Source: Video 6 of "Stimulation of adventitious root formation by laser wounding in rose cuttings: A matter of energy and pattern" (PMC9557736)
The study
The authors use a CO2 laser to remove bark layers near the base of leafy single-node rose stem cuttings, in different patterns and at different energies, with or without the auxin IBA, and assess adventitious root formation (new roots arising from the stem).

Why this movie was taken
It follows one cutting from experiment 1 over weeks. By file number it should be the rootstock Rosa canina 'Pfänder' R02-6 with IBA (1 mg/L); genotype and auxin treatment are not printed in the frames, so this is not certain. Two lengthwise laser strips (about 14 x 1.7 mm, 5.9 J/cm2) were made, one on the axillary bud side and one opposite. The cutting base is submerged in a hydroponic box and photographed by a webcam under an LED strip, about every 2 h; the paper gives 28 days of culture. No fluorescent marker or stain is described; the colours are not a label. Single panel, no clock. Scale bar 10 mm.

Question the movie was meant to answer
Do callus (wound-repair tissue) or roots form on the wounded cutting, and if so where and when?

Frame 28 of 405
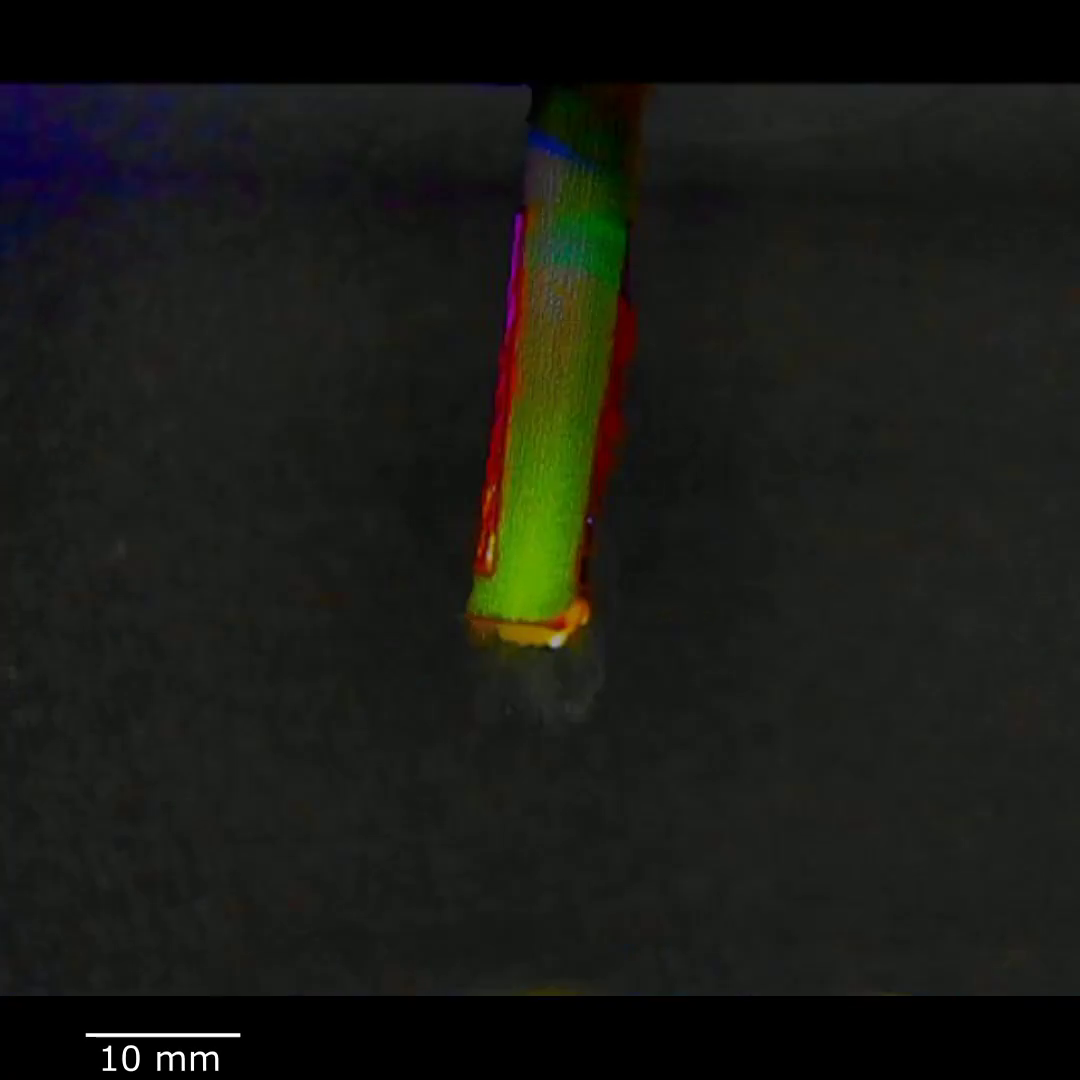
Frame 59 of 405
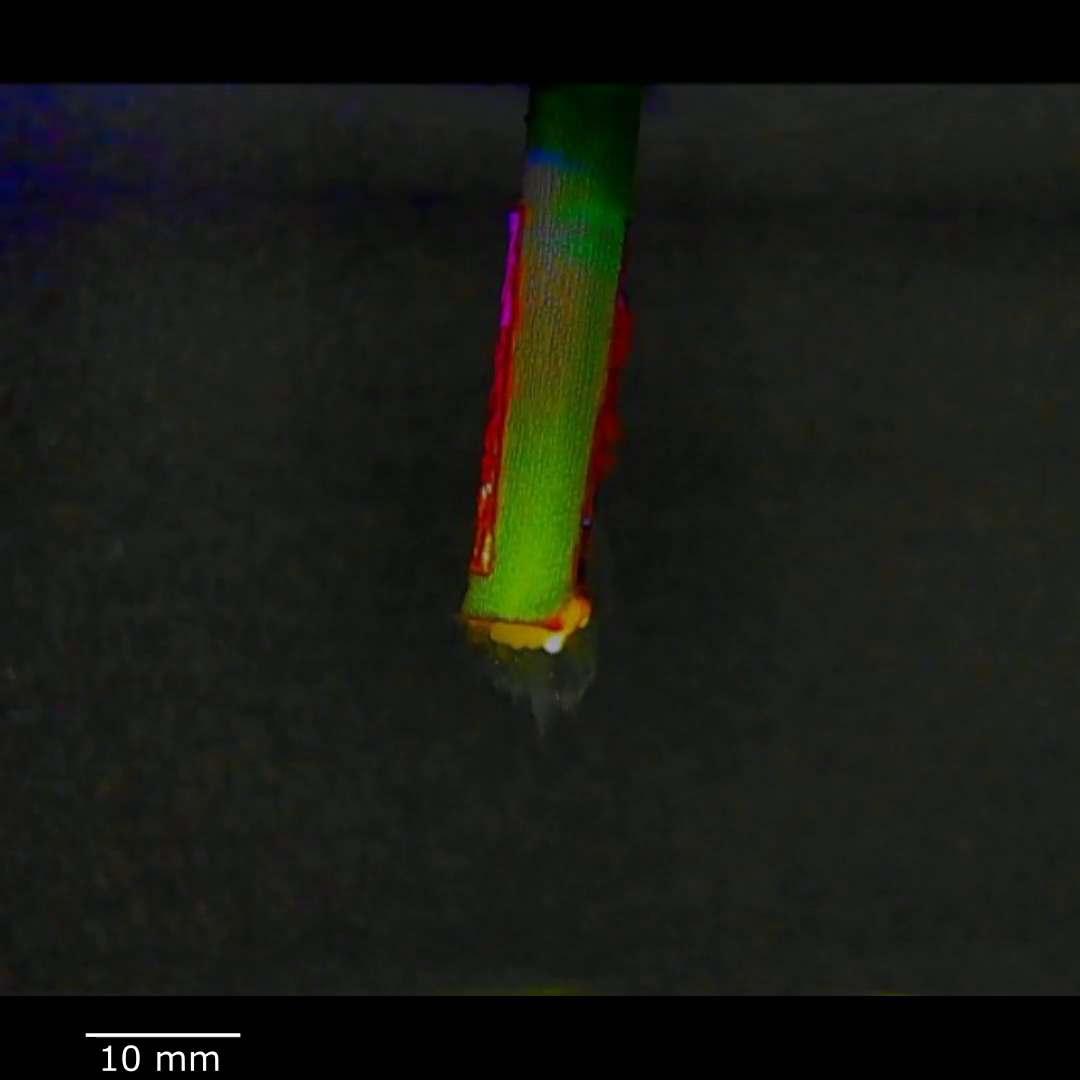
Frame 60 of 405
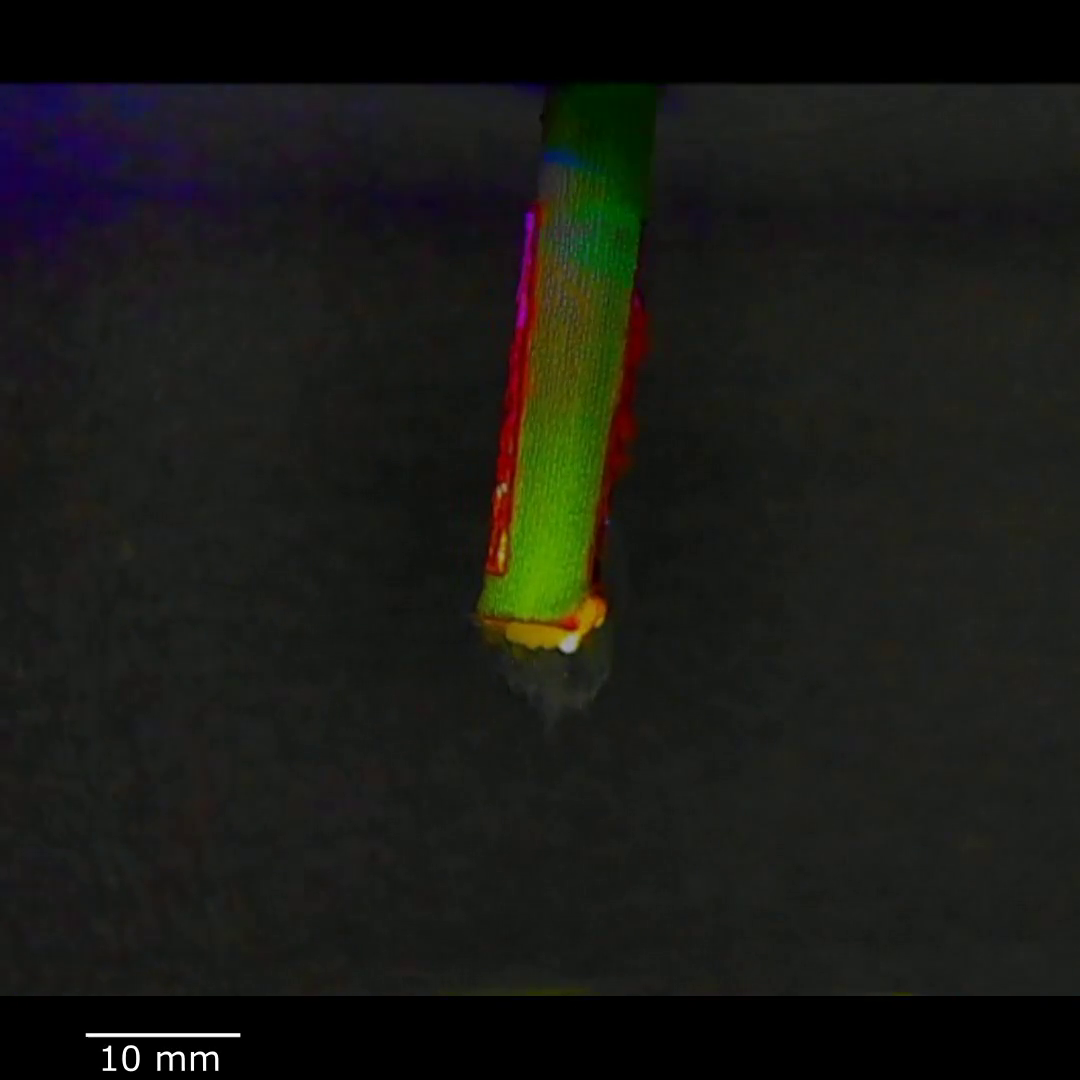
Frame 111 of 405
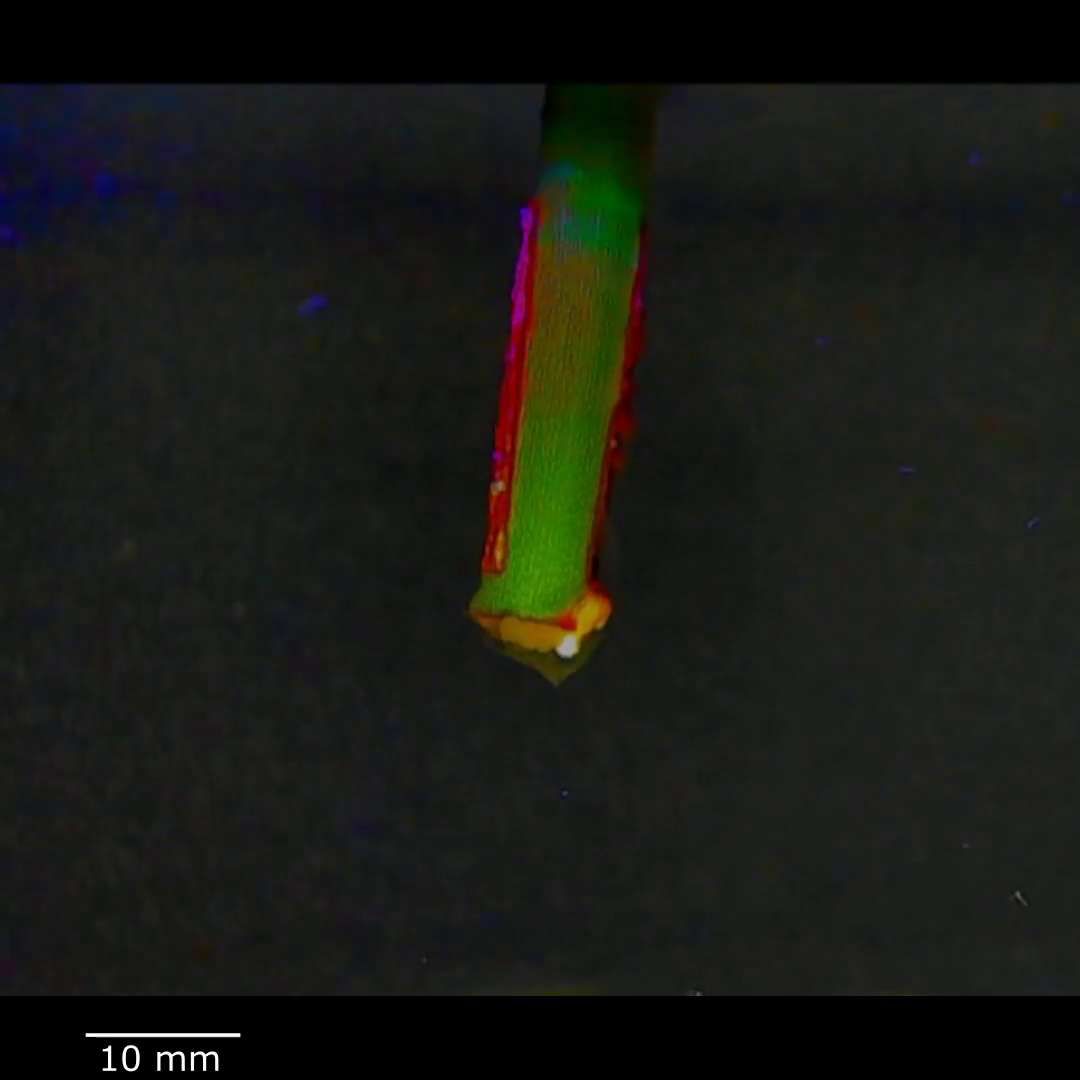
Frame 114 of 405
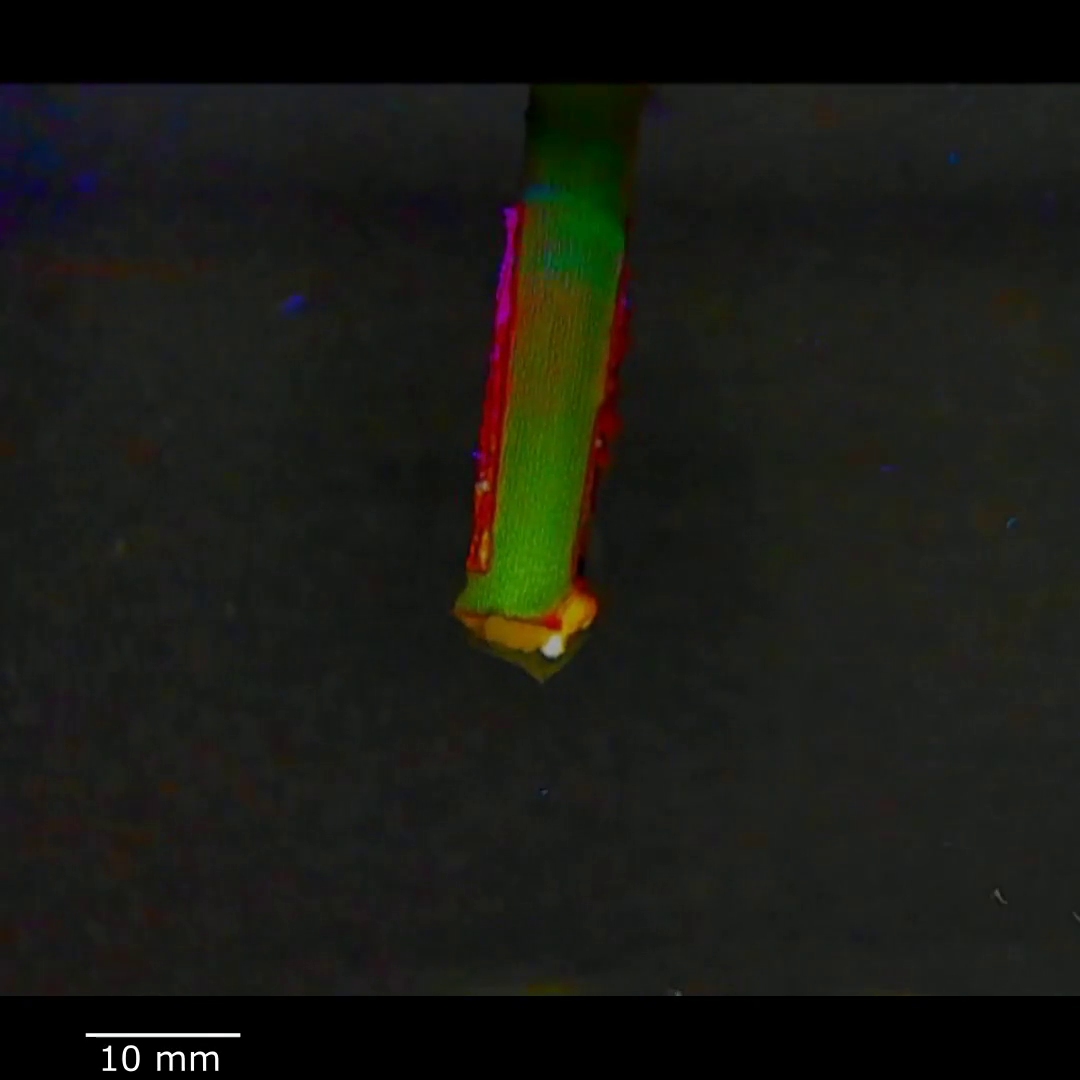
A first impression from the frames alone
The fourth root's exit site is marked by a pale patch almost two weeks earlier. Seen: a narrow pale streak lies at the foot of this strip at frame 28. It persists through frames 111-165, is lumpy by frames 205-220, forms a protruding nodule by 254, swells through 289-306 and releases a root by 312-325. The higher nodules of the same strip never do this. Inference: the site may have been set as a competent patch, or held a slow or paused primordium, long before emergence, so the late rooting of this flank could reflect delayed outgrowth and not late initiation. Alternatively, callus formed first and a primordium was added late.

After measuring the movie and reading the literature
Pale wound streak lies near later root
On one rose cutting, a pale streak at the foot of a laser wound lies beside the place where one root comes out about two weeks later, but the lump that bears the root first shows slightly lower and about six days before it, and two other pale patches followed on that flank and cut edge made no root that could be seen.

What cannot be tested comes first: this is one root on one cutting, seen from outside, with no sections and no replicate of the same condition. When its primordium formed is unknown.

A rose cutting heals laser wounds with callus and then roots, mostly near the base. The first reader saw a pale streak at the foot of one strip and proposed that it marked the site of the fourth root almost two weeks ahead.

The streak is real. It is missing through frame 27, present at 28, and moves with the tissue. Its onset was not filmed, because 27/28 is the largest jump in the movie, from intact wound to callus. About five of nine video frames are new photographs, so at two hours each frames 28 to 312 span about 13 days. The reader's timing holds on that cadence.

The link is weaker than stated. In a registered kymograph the streak has two peaks; the nodule that later bears the root appears as a further peak between about frames 170 and 180, roughly 0.7 mm below the nearer one. It is lumpy by 205-225, swells from 254, and a root leaves its lower lobe at about 307-312. The nodule leads the root by about six days.

Some measurements go the other way. The nearer streak peak itself spreads down by about 4 px, a weak peak sits at the strip edge already at frame 28, the registration has one landmark and no error bar, and the nodule later covers the streak. On the other flank a white patch also lies beside the exit of the first roots, about two days ahead of the first.

Of three pale sites followed on this flank and cut edge, one is beside a root. The upper strip patch stays rootless to the end; the cut-edge lump shows no root until root four covers it. In Video 5, by the paper the same rootstock without auxin, a white foot nodule never roots. Video 7's strip-end callus does not root, while Video 8's strip callus roots all along. So 0 of 3 other movies show a streak that singles out one root.

The best reading is ordinary: patchy callus, growth of the most basal nodule, then a root through it. That the lumps are callus and that basal auxin favours the lowest one is inference. The four-day lag of this flank could be the paper's bud-side bias or chance; the bud is not visible.

Callus at 10-14 days with roots nearby in week four is published for rose, and the paper reports roots just below the strips. Only this site's history is new. Image_2, 3, 9 and 10 and Figs 1-3, 5 and 7 were not opened. Sections of strip ends at several ages would decide.

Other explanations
1. A committed patch or slow/paused primordium present from frame 28 (about 10%). For: same 1-2 mm neighbourhood; slight downward spread; pale patch beside the first roots on the other flank. Against: the nodule's surface peak is new and lower; the upper streak peak fades; the upper patch makes no root. The inside is not visible, so untested.
2. Late rooting of this flank is the bud-side bias the paper reports, or chance (about 50% for the bias as reason for the delay; a separate question from the patch). For: about 75% of root mass on the bud side; later onset with wounding opposite the bud in 'Tan09283'. Against: the bud is out of view; one root cannot separate bias from chance.
3. The early streak is bare or split fibre/wood later overgrown by callus (about 35% as identity of the streak; compatible with the best explanation). For: elongated along the stem, fades. Against: the similar upper patch becomes a nodule.
4. Artefact (highlight, processing, repeated frames; about 3%). Against: fixed to tissue for over 190 frames.

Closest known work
Nearest: PMC8453154 (opened, passages): Rosa 'Hurdal', visible callus at the wounded base after 10-14 days and first visible roots near these places in week 4. Same: callus first, roots nearby about two weeks later. Differs: base only, no single site tracked. PMC9557736 (opened): the source; callus at wounds, roots just below strips, wound-lower-region rooting (Fig 9). Differs: no site followed. PMC11350080 (opened, passages): rose primordia that form but do not protrude in a difficult-to-root genotype, the precedent for blocked outgrowth; differs in internal imaging and no surface marker. PMC11941866 (abstract opening only): Prunus mume, callus by 14 d, primordia emerge at 28-35 d. PMC3922303 (abstract opening only): preformed primordia in Solanum dulcamara. Left as new: only the frame-by-frame history of one site in one cutting.

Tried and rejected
Stem-template registration drifted about 20 px along the featureless stem axis, so the upper nodule was tracked as a landmark. Background brightness gave no clear day cycle, so cadence rests on the repeat pattern, which is clear in frames 160-260 and weaker elsewhere, and on the stated 2 h interval. Counting every frame as 2 h is rejected: 405 frames would be 33.75 d against 28 d of culture. The Video 5 white-area measure dips at frames 316-331 (34 and 11 px) although the nodule is still visible at 330; this looks like display dimming. No rate of 'pale patch predicts root' was computed: too few sites. A registration error estimate and the same kymograph on the right strip were not run.

